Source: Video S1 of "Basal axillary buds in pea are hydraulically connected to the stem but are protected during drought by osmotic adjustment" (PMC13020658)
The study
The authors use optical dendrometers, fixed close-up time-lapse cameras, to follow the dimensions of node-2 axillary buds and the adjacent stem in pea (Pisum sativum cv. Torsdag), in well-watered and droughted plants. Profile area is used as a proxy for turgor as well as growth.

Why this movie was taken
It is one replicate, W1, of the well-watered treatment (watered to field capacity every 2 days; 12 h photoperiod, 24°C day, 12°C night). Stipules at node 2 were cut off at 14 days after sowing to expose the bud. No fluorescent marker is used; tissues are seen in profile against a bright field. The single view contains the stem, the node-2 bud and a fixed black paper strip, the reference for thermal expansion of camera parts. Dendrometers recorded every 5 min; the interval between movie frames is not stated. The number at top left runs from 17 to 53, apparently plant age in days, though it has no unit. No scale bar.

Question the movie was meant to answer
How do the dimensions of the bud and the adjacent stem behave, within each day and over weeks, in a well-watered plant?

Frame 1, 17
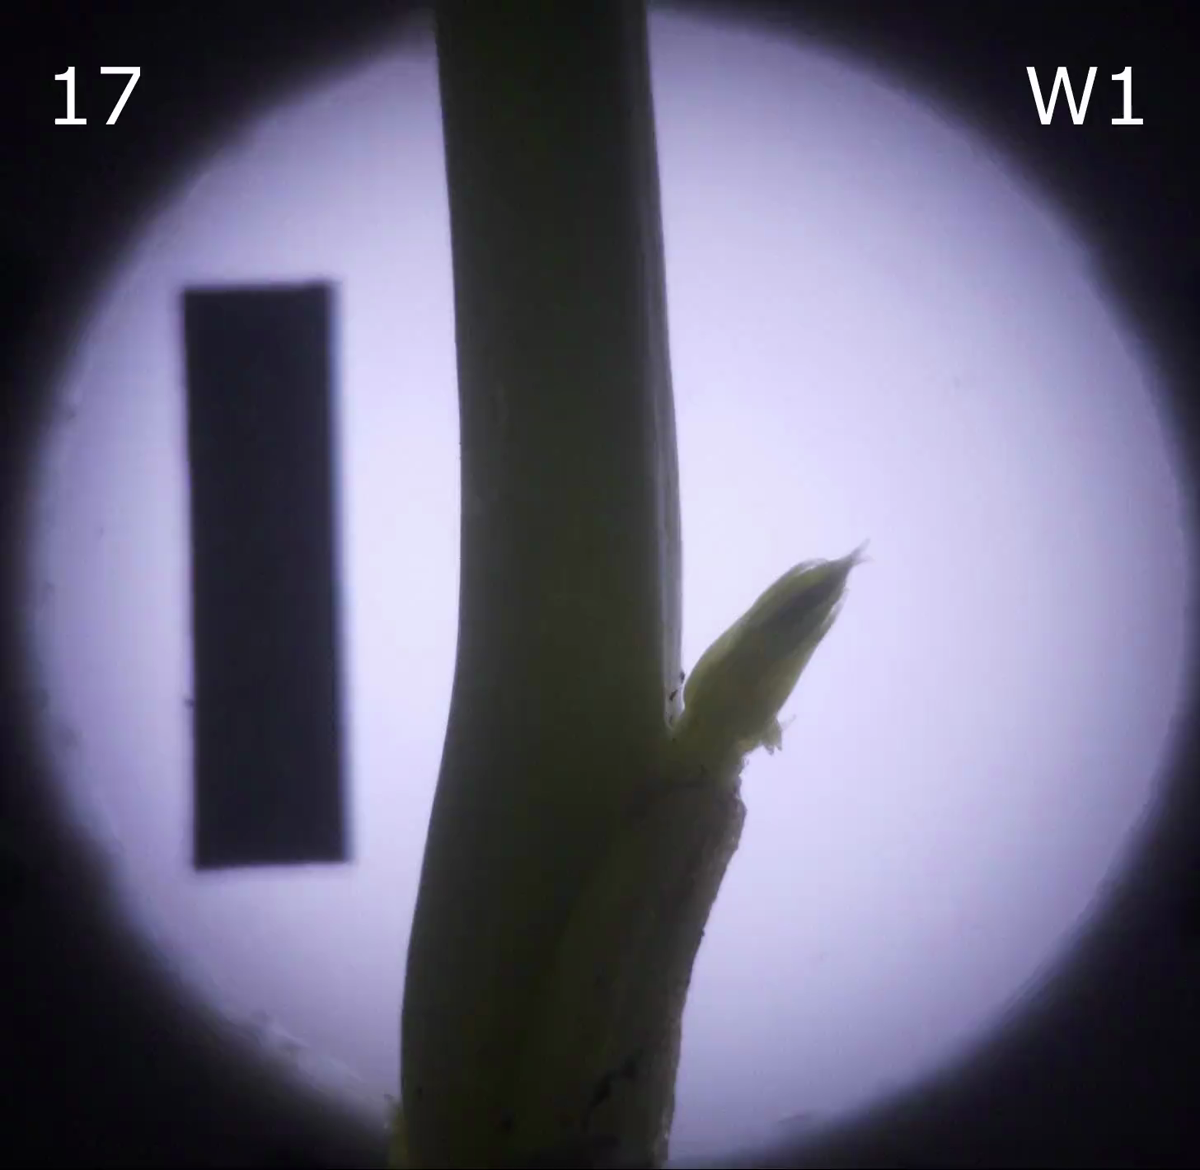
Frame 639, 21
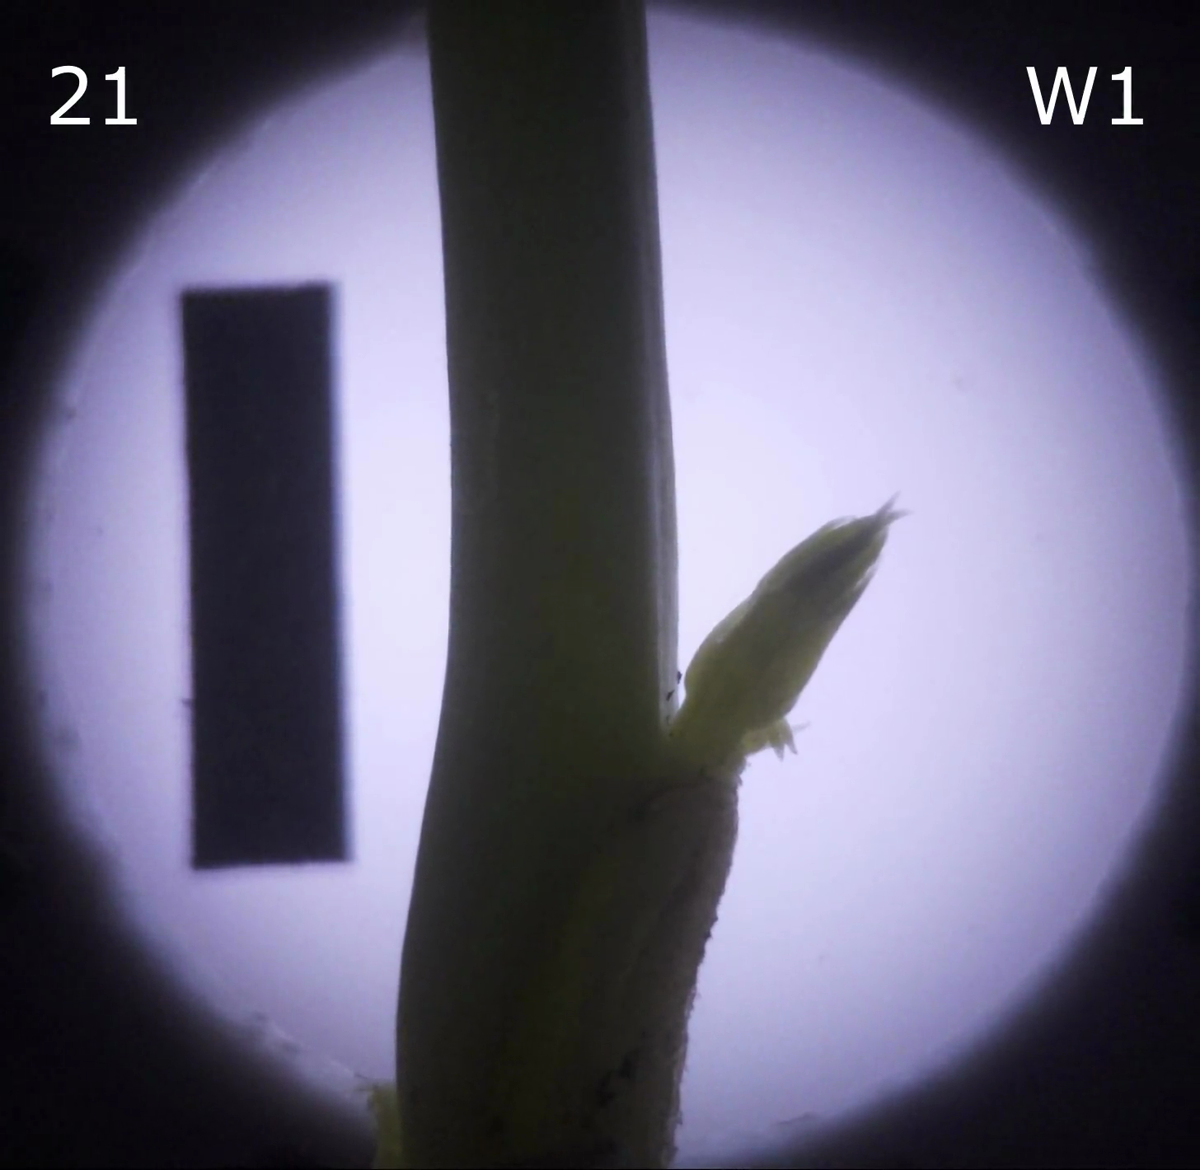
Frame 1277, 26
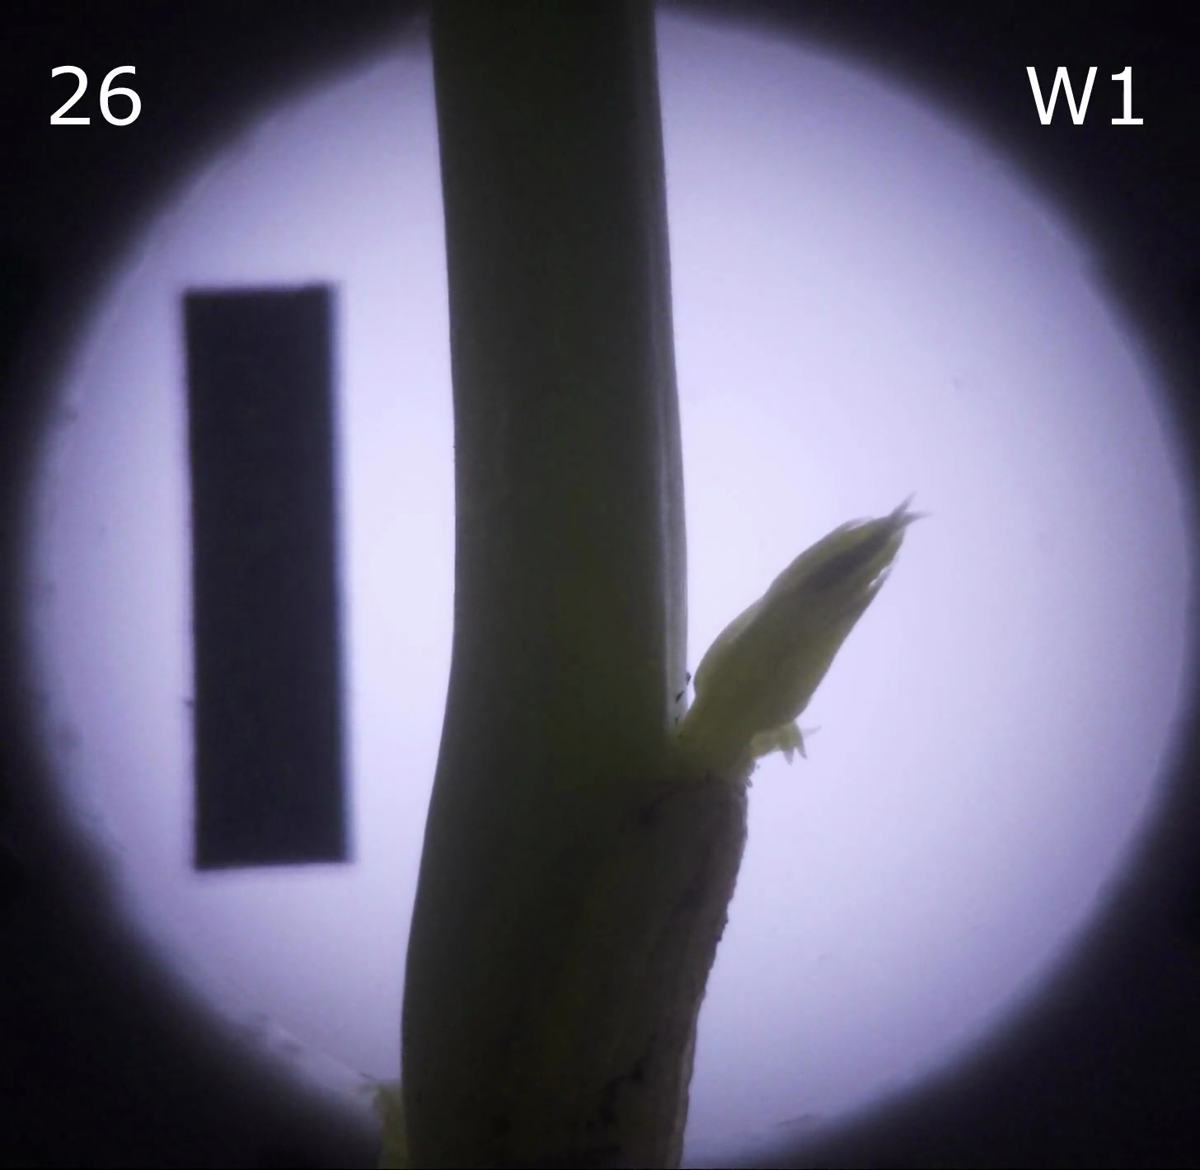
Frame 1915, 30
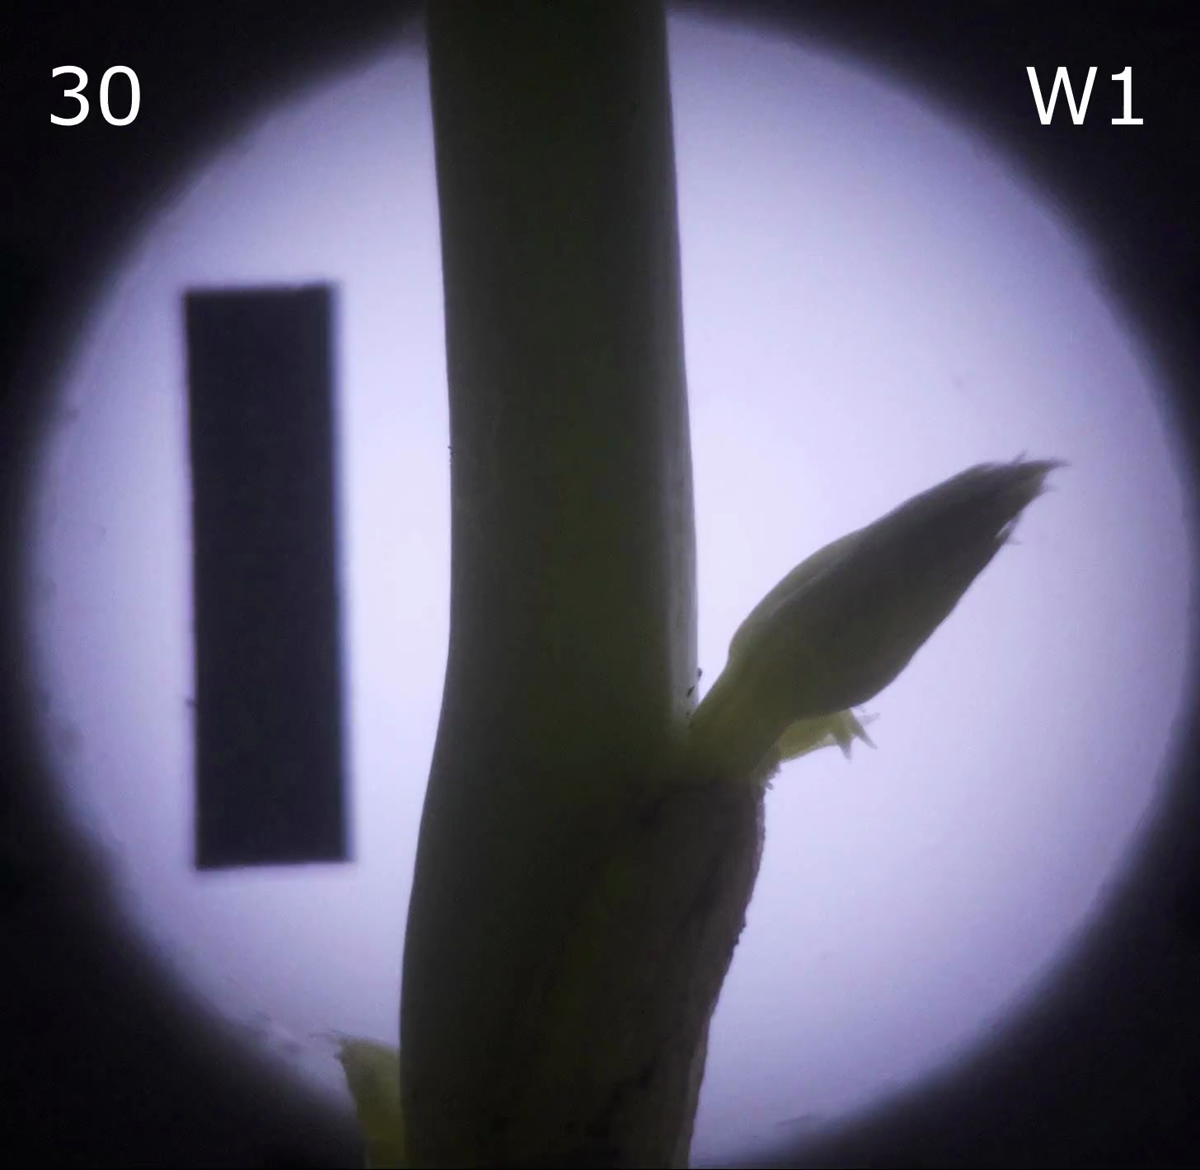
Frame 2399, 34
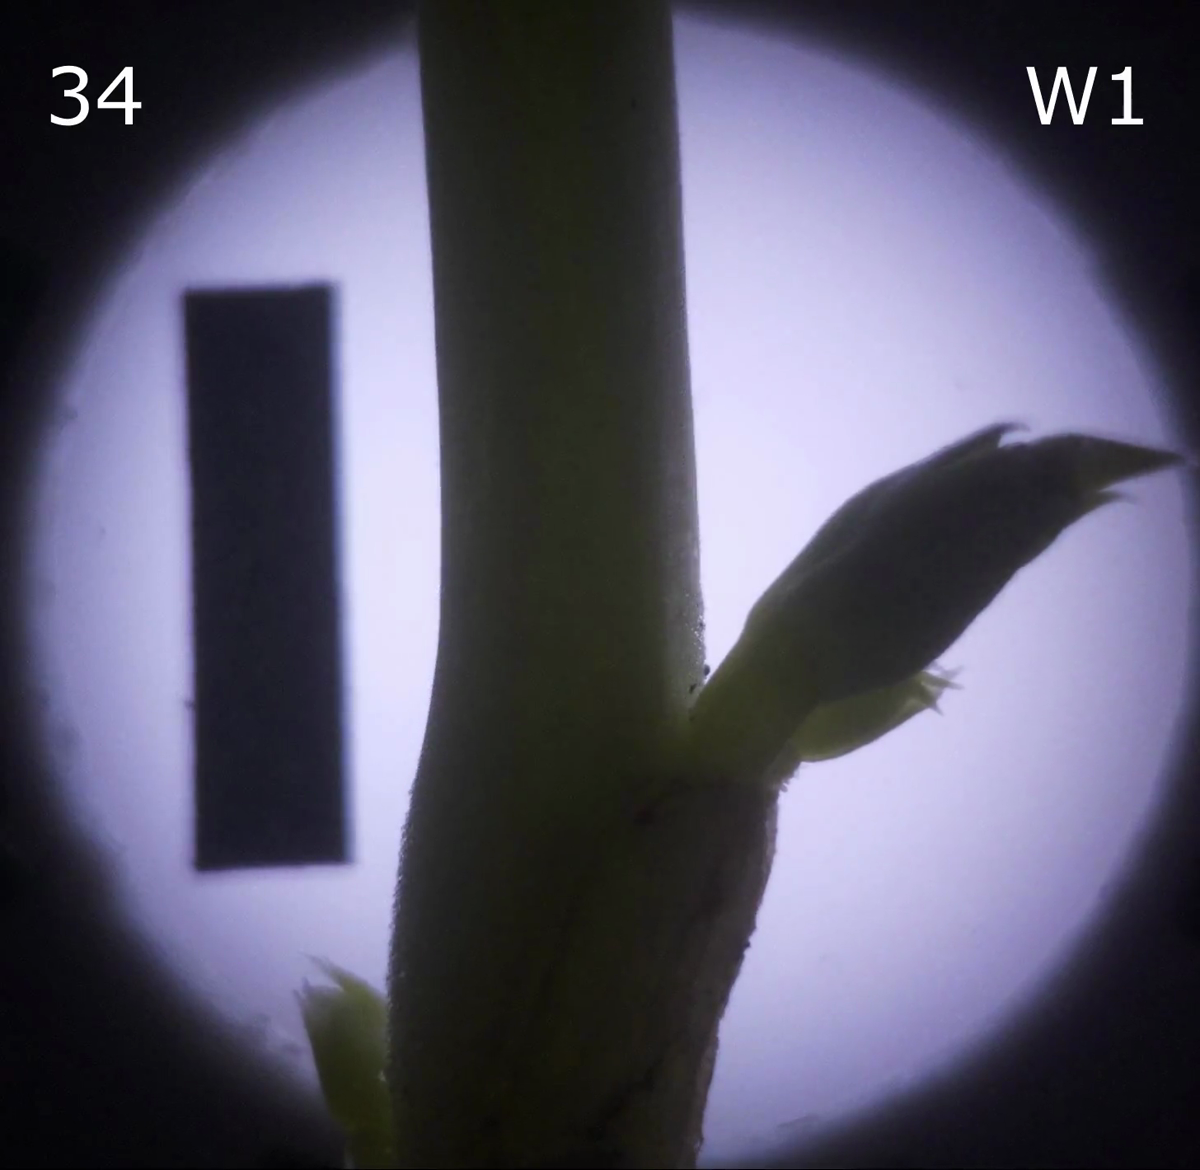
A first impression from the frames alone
The bud is already growing when recording starts, then stops within hours at several sites, possibly because mounting the dendrometer imposed the arrest. Seen: the bud is clearly longer and larger by frame 145 than in frame 1, and the outline then holds through frame 290 and beyond. The notes record a sharp stop late on day 17, the same stop in the toothed structure and the lower-node shoot, and day-17 growth in a second well-watered plant. Established knowledge: buds respond to light quantity, red:far-red ratio and touch. Inference: a stop within a day of the start, shared by nodes and plants, could come from enclosing the node in a camera housing (shade, altered light, touch) or from a transfer between chambers, rather than from apical dominance returning at that moment. The growth before it may simply be the normal pre-installation course or a response to stipule removal. This matters because the 'dormant' baseline may be partly made by the instrument.

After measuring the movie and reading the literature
Pea bud growth pauses soon after filming starts
In the first filmed day a pea side-bud swelled by about half and then stopped for ten days; three of six other filmed buds did something similar but stopped up to a day apart, one after pausing and then doubling under the camera, and the paper already plots this spurt and reports that cutting off the covering leaflets triggers bud growth.

What cannot be tested comes first: no movie shows a bud without a camera, with mounting delayed, or with its stipules left on. The cause of the growth pulse, and of its end, is therefore inference.

What is seen is solid. Pea bud W1 grew about 49% in its first 110-120 filmed frames, under one day, then held for more than 700 frames, at three different thresholds. Its tip advanced about 60 pixels and stopped. The black reference strip stayed flat. The lower-node shoot stopped the same day, judged from crops; its pixel count was too noisy to confirm this. The toothed structure rose, then mainly swung up and down daily, so its stop is less clean.

Counting W1, 4 of 7 measured plants have a large early pulse and plateau, and 3 of 7 (W5, D1, D5) do not. The four stops lie at about frames 118, 145, 199 and 262, about a day apart from first to last. A housing that stopped growth should act at a similar delay and persist. Instead, W1-W3 sped up before stopping. W4 gained only about 4% by frame 100 and then more than doubled in the same housing. Fig. 1b shows W4 had already risen about 8% before that pause, so its course is growth, pause, larger growth. W1-W3 later outgrew the frame while housed. A lasting arrest by the instrument is thus unlikely, though a temporary effect of the foil-covered housing is not excluded.

The paper offers the simplest trigger: cutting the stipules at day 14 caused immediate growth of up to 20% over 18 hours in pilots, so analysis was postponed. Fig. 1b plots the very pulse and plateau noted here. I prefer an excision-triggered pulse that ends by itself, at about 65%. Evidence against this too: the pulses reached 49-130%, lasted longer than 18 hours, differed strongly between plants treated alike, and W4's main rise came late.

A shared room-level timing may contribute. Later growth days coincide between plants in a post hoc test (p 0.012-0.019), but this weakens to about 0.06 without W3. The first pulse was also larger in the W than the D group before drought began, a possible baseline difference of borderline strength.

All four main figures and the full argument of the text were read; only Fig. 1 covers this first day, and Figs S1-S5 could not be viewed. The pattern is real and already in the source paper. The instrument-arrest interpretation is not supported.

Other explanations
1) Housing or mounting imposes the arrest (about 10%). For: foil-covered housings; W1 and W2 stop within about a day of the first frame; light quality can alter Arabidopsis bud growth within 6 h (PMC5444464); W4, W2 and W5 already slow in the first hours. Against: W4 gained only about 4% by frame 100 (about 17 h) and then rose to +107% in the same housing; Fig. 1b shows it had risen about 8% from the earlier figure start, so this is growth, pause, larger growth, not a simple late start. W2 likewise paused at frames 55-73 and resumed. The four stops span about a day. W1-W3 later outgrew the frame while housed. These argue against a lasting arrest imposed by the housing; a partial or temporary effect is not excluded. 2) Room-level or whole-plant timing of sporadic growth (about 25%, may combine with excision). For: pulses peak between about midday and dusk; later growth days coincide in seven plants (permutation p 0.012, shift p 0.019; 0.004 and 0.005 on values rounded with ties). Against: post hoc; p 0.055-0.066 when W3 is left out; W5 takes no part; 3 of 7 plants skip the first pulse. 3) Drift, focus or threshold artefact (under 1%): flat reference, tip displacement, three thresholds agree.

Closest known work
Nearest: PMC13020658 (opened; source). Same buds, same curves, and excision-induced growth stated. Left over: it does not say why the pulse exceeds 20%, why it ends, or why it differs between plants; I do not resolve these either. PMC10231355 (opened, passages): pea node-2 bud growth by hourly time-lapse, with bud release separated from sustained growth; it uses decapitation and hormones, not stipule removal or dendrometers. PMC5444464 (opened, passages): higher R:FR speeds Arabidopsis bud growth within 6 h; the opposite change in another species. PMC5671643 (opened, passages): review of stem growth and sugar competition restraining buds. PMC10053601 (abstract only): mechanical stimulation described as increasing axillary bud activity in petunia. My searches found no paper on dendrometer-imposed bud arrest; the search covers titles and abstracts only.

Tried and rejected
Lower-shoot pixel count: too noisy, replaced by crops. 'All buds stop together after mounting': rejected by stop times in 4 plants and by non-growth in 3. 'W4 was idle until frame 100': narrowed, because Fig. 1b shows about 8% growth before that pause. Threshold or drift artefact: rejected. Growth-day synchrony as a firm result: not kept, since it depends partly on W3. Searches on stipule removal and touch gave no direct precedent in pea.

